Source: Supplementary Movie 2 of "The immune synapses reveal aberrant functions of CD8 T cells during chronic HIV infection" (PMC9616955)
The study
The authors place human CD8 T cells, purified from blood of HIV-negative donors and of treated or untreated people living with HIV, on glass-supported planar lipid bilayers that mimic a target cell surface. The bilayers carry anti-CD3 antibody, which engages the T-cell receptor complex, and ICAM-1, the ligand of the integrin LFA-1. They film the contacts the cells make.

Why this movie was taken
It is part of the basic description of how cells behave on the bilayer. It is a single-panel bright-field (transmitted light) view of one cell, in grey, with no fluorescence shown; a companion movie shows the same cell in the anti-CD3, ICAM-1 and reflection (IRM) channels. Imaging was on a confocal microscope with a 60x objective at 37 °C, one image every 2 min for 30 min (16 frames). The donor's infection status is not stated for this cell, and no scale bar or clock is visible in the frames checked.

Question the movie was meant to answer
How do the cell's position, shape and outline behave over time while it is on the bilayer?

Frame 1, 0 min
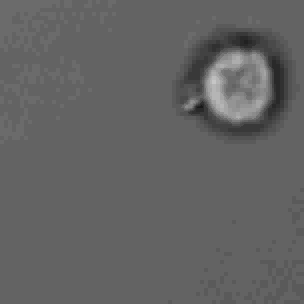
A human CD8 T cell is meeting a flat stand-in for a target cell: a fluid lipid bilayer whose anti-CD3 can engage its T-cell receptor complex and whose ICAM-1 can bind its integrin LFA-1. In other work, receptor signalling drives actin polymerization that spreads the cell and raises LFA-1 affinity. Myosin IIA is then needed to assemble a receptor-rich centre inside an integrin ring and to keep the contact still [PMC3421155]. If that pattern stays symmetric, the cell stops and forms a stable synapse, across which granule release is guided partly by ligand-bound LFA-1 [PMC9184626]. If symmetry breaks, the cell forms a front and rear and crawls while still signalling, a motile contact called a kinapse. Following position and outline for 30 min tests which behaviour this cell adopts.

At this first time point the cell is compact and only slightly oval, with no broad lamella or elongated body, so it shows no clear front-rear axis. Its one asymmetry is a short, narrow projection at one flank, possibly a small membrane protrusion or a trailing uropod-like tail, though an attached particle would look similar. The mottled interior probably reflects the nucleus and organelles. Bright field shows refraction rather than adhesion, but the companion movie of this cell shows no dark IRM footprint and no ICAM-1 or anti-CD3 build-up beneath it, so close contact has not yet formed.

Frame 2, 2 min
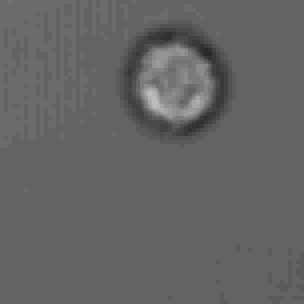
The T cell is still only loosely held and has not stopped on the bilayer: in 2 min it moved by a little under one cell diameter, toward the flank that carried the narrow projection. Assuming a typical 7 µm lymphocyte, that is roughly 3 µm/min, within reach of crawling T cells. The companion movie nevertheless shows no dark IRM footprint and no ICAM-1 or anti-CD3 build-up under the body, so crawling on LFA-1 and receptor contacts is unlikely. Drifting or rolling on small tethers fits better; stage drift is also possible.

The projection is no longer visible in bright field, but a small bright IRM spot lies at the cell margin toward that flank. Bright IRM signal means membrane near the bilayer without tight adhesion, so the projection was probably a probe now tucked close to the bilayer, though a particle remains possible. Because it lay on the side the cell moved toward, a trailing uropod looks unlikely.

The body is about a tenth wider, without a lamella or tail. The rearranged interior fits turning or rolling, but a focus change could also contribute.

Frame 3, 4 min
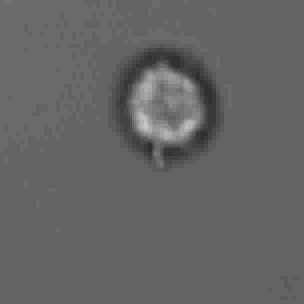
The T cell is still shifting on the bilayer, but more slowly: its body moved by about a third of its diameter, roughly 1 µm/min on the same 7 µm assumption. The main bright patches along its advancing margin keep their arrangement, so the body slid rather than rolled over this interval. The companion movie still shows no dark IRM footprint or ligand build-up beneath it, which fits a cell drifting on weak attachments better than integrin-based crawling; stage drift remains possible.

A thin process now extends about a third of a cell diameter from the side the cell moved toward. Its position argues against a uropod or trailing retraction fibre. A narrow projection seen a second time makes a protrusion by the cell likelier than a chance particle, and a faint bright IRM spot lies close to it, suggesting that it reaches near the bilayer. It is probably an actin-based, microvillus- or filopodium-like probe, of the kind T cells use to test opposing surfaces [PMC10036606], or a membrane tether. The outline is slightly more angular, with a small peak at the opposite pole, which may reflect uneven cortical tension. The body has not widened or elongated, so neither a settled synapse nor a clearly polarized kinapse is evident.

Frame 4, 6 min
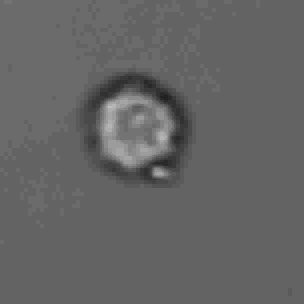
The T cell has sped up again and is swinging round, so it still has not settled into a stationary contact. Its body moved by about half a diameter, roughly 2 µm/min on the same 7 µm assumption, obliquely to the line of the earlier process. Meanwhile its interior turned by about 30° as a unit. A rigid turn in the plane of the bilayer explains the rearranged marginal patches, and rolling is unlikely over this interval.

A compact, refractile body now lies just off the cell's flank, with no visible stalk, within about a tenth of a diameter of where the tip of the process was at 4 min. Around the cell it turned the same way as the interior, by about 40°. The simplest reading is that it is the same structure, shortened or thickened, and that its tip stayed held near the bilayer while the body swung around it. That makes whole-stage drift a poor explanation; a separate particle remains possible.

The body remains rounded and no wider, with no tail or lamella. The companion movie still shows no dark IRM footprint beneath it, so this motion looks like a tethered, weakly attached cell rather than crawling on an adhesive contact.

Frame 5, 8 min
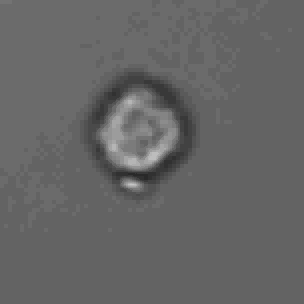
The T cell has almost stopped travelling as it makes its first close contact with the bilayer. Its body shifted by less than a tenth of a diameter in 2 min, the smallest displacement so far. At this time point the companion movie shows a dark, elongated IRM patch under the cell, about three quarters of the bright body's diameter by area, with ICAM-1 and a little anti-CD3 gathering in it. LFA-1 and receptor binding therefore probably provide the brake.

The cell also rocked back: the refractile body moved about 35–40° around it, undoing the previous turn, at about 1.5 µm/min on the 7 µm assumption while staying close to the margin. The marginal patches and interior best match a similar turn in the same direction, although less uniquely. That fits the refractile body being a cell protrusion or tethered bleb that turns with the cell, its tip no longer held in place; a particle on the surface remains possible.

The outline is more angular, with a shallow indentation on the side away from the refractile body, probably local cortical remodelling as the underside begins to spread. The contact is still small and asymmetric, so this is the start of adhesion rather than a stable synapse.

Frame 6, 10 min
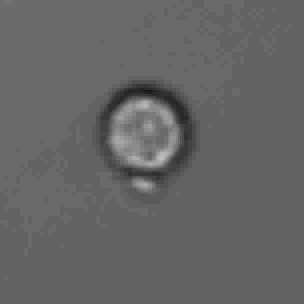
The T cell is spreading rapidly on the bilayer while its upper body rounds up. In 2 min the dark IRM footprint in the companion movie grew from smaller than the bright body to about one and a half times its diameter, with ICAM-1 gathered across it and weaker anti-CD3. In bright field the cell instead looks about a tenth narrower and its corners and indentation are gone. The two fit together if receptor and LFA-1 signalling drives a thin actin-based sheet outward under the cell, too thin to show in bright field, while cortical tension draws the thicker body above it into a smooth dome. The surrounding dark halo also narrowed sharply, probably because the cell settled lower, though a focus change could contribute.

The body's centre moved by less than a tenth of a diameter, partly because the margins around the earlier indentation drew in more than the opposite side.

The rocking has stopped, since the interior keeps its orientation. The refractile body shifted only about 10° around the cell and stayed beside it, which favours attachment, though no stalk is visible. A second slow interval, now with a broad footprint, marks adhesive arrest; the ligands are not yet sorted into a mature synapse.

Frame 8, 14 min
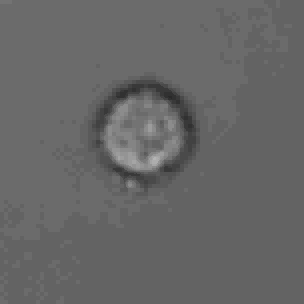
The T cell is holding its place and starting to organize its contact. Its bright body broadened by roughly an eighth while its centre moved only a few percent of a diameter; the outline first became angular and then smoothed. Underneath, the companion movie shows the opposite trend: the IRM footprint shrank from about 1.6 to 1.3 body diameters while ICAM-1 and anti-CD3 signal rose, with anti-CD3 becoming strongest toward the centre. The widening seen here is therefore probably the domed body settling and flattening onto an existing contact, not further spreading. The paler dark rim fits a flatter cell that refracts less light, although focus could contribute. In CD4 T cells on similar bilayers, contact area contracts after spreading and this depends on myosin IIA [PMC3421155]; the same process may act here.

The central spot and main marginal patch remain recognizable, so the cell is not rolling; it turned about 10°, with the refractile body shifting slightly further the same way. That body has shrunk and dimmed, perhaps through retraction or by leaving focus. Sustained arrest on a broad, contracting contact that gathers both ligands points to a forming synapse rather than a kinapse.

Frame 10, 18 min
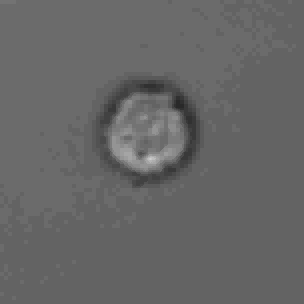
The T cell is holding its position while the contact beneath it sorts its ligands. In the companion movie ICAM-1 has cleared from the centre into a ring by 16 min, anti-CD3 is strongest inside it, and the IRM footprint contracted from about 1.3 to 1.1 body diameters. Receptor transport and myosin-driven contraction could produce this pattern. The bright body's centre moved only a few percent of a diameter in 4 min and it did not broaden further. Its edge is still active: the margin roughly opposite the refractile body flattened, and beside it a small notch deepened. The cortex there was probably pulled in by local actomyosin contraction, or left behind as its neighbours pushed out.

Several internal spots and the main marginal patch turned together by about 10–15°, a slow pivot rather than rolling. The footprint's long axis turned by about 10° in the same sense, so the adherent cell itself probably pivoted.

The refractile body faded by 18 min, leaving a short dark peak. A bright IRM spot appeared at that place, so the structure probably sank close to the bilayer rather than being fully retracted or lost.

Arrest above an integrin ring with a receptor-rich centre now supports a synapse over a kinapse.

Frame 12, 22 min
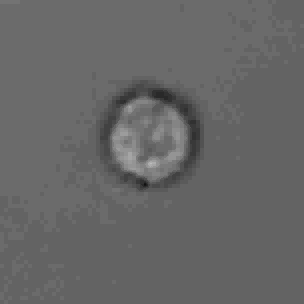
The T cell keeps remodelling its edge while staying arrested. The deep notch filled in within 2 min, so it was a transient feature rather than a stable retraction site; local actin protrusion or relaxing cortical tension probably pushed the margin back out. The flattened side then domed, and the opposite pole bulged slightly beside the dark peak, making the cell a little longer than wide.

Most displacement came after the notch closed: the bright internal spots moved together toward the dark peak by about 6% of a diameter, roughly 0.2 µm/min on the 7 µm assumption. Their arrangement barely turned, so the pivoting paused. Slight creep or stage drift could explain this shift.

The peak became darker and more compact. In the companion movie a bright IRM spot sits at this place, strongest at 20 min and weaker by 22 min, so a remnant of the refractile body or a new protrusion probably lies close to the bilayer without tight adhesion. Beneath the body the IRM footprint stays about as wide as the bright outline, and anti-CD3 is still concentrating toward its centre inside a patchy ICAM-1 ring. The edge activity therefore accompanies a maturing synapse, not the start of a kinapse.

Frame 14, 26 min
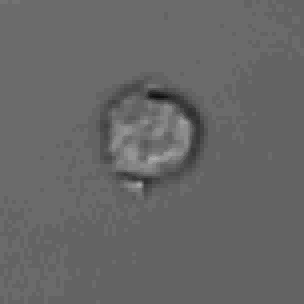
The T cell stays arrested while its synapse tightens and a small surface structure returns. In the companion movie anti-CD3 gathered into a compact central cluster between 22 and 26 min, about three times stronger than the zone around it, and ICAM-1 stayed in a ring with an empty centre, the pattern of a mature synapse.

At the edge, the bulge beside the dark peak drew back by 24 min, leaving the peak exposed as a short stub. By 26 min a refractile body had appeared next to it, extending about a sixth of a diameter from the margin. The bright IRM spot that had marked this place was gone from 24 min, so a remnant may have lifted off the bilayer into view; regrowth of an actin-based protrusion or a membrane bleb could also explain it. Either way, the earlier body probably had not been fully retracted or lost.

The body is about a twentieth wider and slightly shorter, probably through uneven cortical remodelling. The rim paled on one side, which may mean local flattening, though focus could contribute. Its internal spots largely keep their arrangement and shifted back by about 5% of a diameter, so the earlier creep was not sustained migration. The projection has not become a travelling cell's front or tail.

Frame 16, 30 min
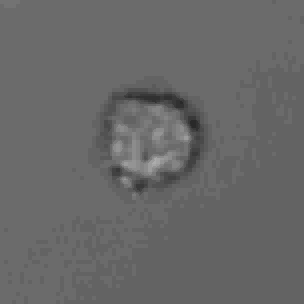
The T cell ends the movie still arrested on a mature synapse, with an active cortex but no travel: its width and internal spots barely changed in 4 min. In the companion movie anti-CD3 forms a compact central cluster within an ICAM-1 ring. By 28 min the margin opposite the projection had drawn inward by about a twentieth of a diameter and dented slightly; by 30 min it had smoothed into a flat side, probably through local actomyosin contraction. The footprint meanwhile widened modestly, with ICAM-1 strengthening at one corner beyond the bright outline at 30 min, so the thin contact edge can extend where the body above shows little change.

The refractile body shrank and dimmed within 2 min and now sits in a small recess at the margin, beside the stub. It slid about 20° around the cell and the stub about 10°. A bleb or protrusion being pulled back fits this rapid reversal, although focus may contribute.

Overall, the cell moved mostly in the first 6 min, before close contact, then stopped as adhesion began and reshaped its edge for over 20 min. Lasting arrest without a front or tail, together with the sorted ligands underneath, shows a stable synapse rather than a kinapse.

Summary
The CD8 T cell has two possible anchors on the bilayer: anti-CD3 for its T-cell receptor complex and ICAM-1 for LFA-1. In other work, receptor signalling drives actin spreading and strengthens LFA-1 adhesion, and myosin IIA is needed to sort the contact and keep it still [PMC3421155]. A symmetric contact holds the cell, whereas a polarized one lets it crawl.

Here the cell travelled for the first 6 min, ending about one and a half body diameters from its start, with no close-contact footprint beneath it in the companion movie. From 4 to 6 min it swung about 30° as a unit, its thin process apparently held near the bilayer. It almost stopped at 8 min, exactly when the first IRM and ICAM-1 patch appeared. By 10 min the footprint had spread to about one and a half body diameters while the visible body rounded up. The footprint then contracted to about one body diameter by 20 min, ICAM-1 formed a ring by 16 min, and anti-CD3 gathered into a compact centre by 26 min. The margin kept working throughout: a notch opened and filled, a small refractile body faded and returned, and one side flattened. This probably reflects continued actin and myosin activity in an adherent cell.

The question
The movie answers this clearly for gross position and partly for shape and outline. Frames from 0 to 6 min show displacement, and those from 8 to 30 min show lasting arrest within a small fraction of a diameter. The cell stayed roundish and never developed a sustained front, tail or elongated body. Between 10 and 30 min its bright body became roughly a tenth wider and its smooth outline became angular, with small notches, bulges and a peak.

Bright field alone favours a stopped contact over a kinapse but hides the adhesive footprint, and at 10 min it even suggests rounding while the underside is spreading. The companion movie of the same cell shows a mature synapse. Two-minute sampling leaves early drifting and rolling incompletely separated, but integrin-based crawling is unlikely without a footprint.

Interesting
1. A small surface body kept returning, and its visibility mirrored its height. It was refractile at 6–12 min and dim at 14 min; it faded to a dark peak with a bright IRM spot at 18–22 min, then was refractile again at 26 min without the spot. It may be one protrusion or bleb that sinks toward the bilayer and lifts off. Confidence is moderate that it was attached, low on its identity. Fast z-stacks with membrane dye and F-actin and ezrin reporters would separate bleb, protrusion and particle.

2. The cell rocked before it adhered and pivoted slowly afterwards. It turned about 30–40° one way from 4 to 6 min and back by a similar angle by 8 min, then 20–30° from 10 to 18 min, with little turn later. The footprint's long axis turned similarly in that second period, so the adherent cell probably pivoted with its contact until anti-CD3 centralized. Confidence is moderate for 4–8 min, lower later. Images every few seconds with nuclear and centrosome labels and bilayer fiducials would test it.

3. Bright body and footprint changed in opposite directions: the body narrowed as the footprint spread at 10 min, then widened as it contracted to 14 min. A thin sheet spreading under a domed body that later settles could explain this. Confidence is moderate for the footprint, low for cell height because focus could mimic it. Height from z-stacks alongside IRM area, with myosin II inhibited or LFA-1 blocked, would test it.

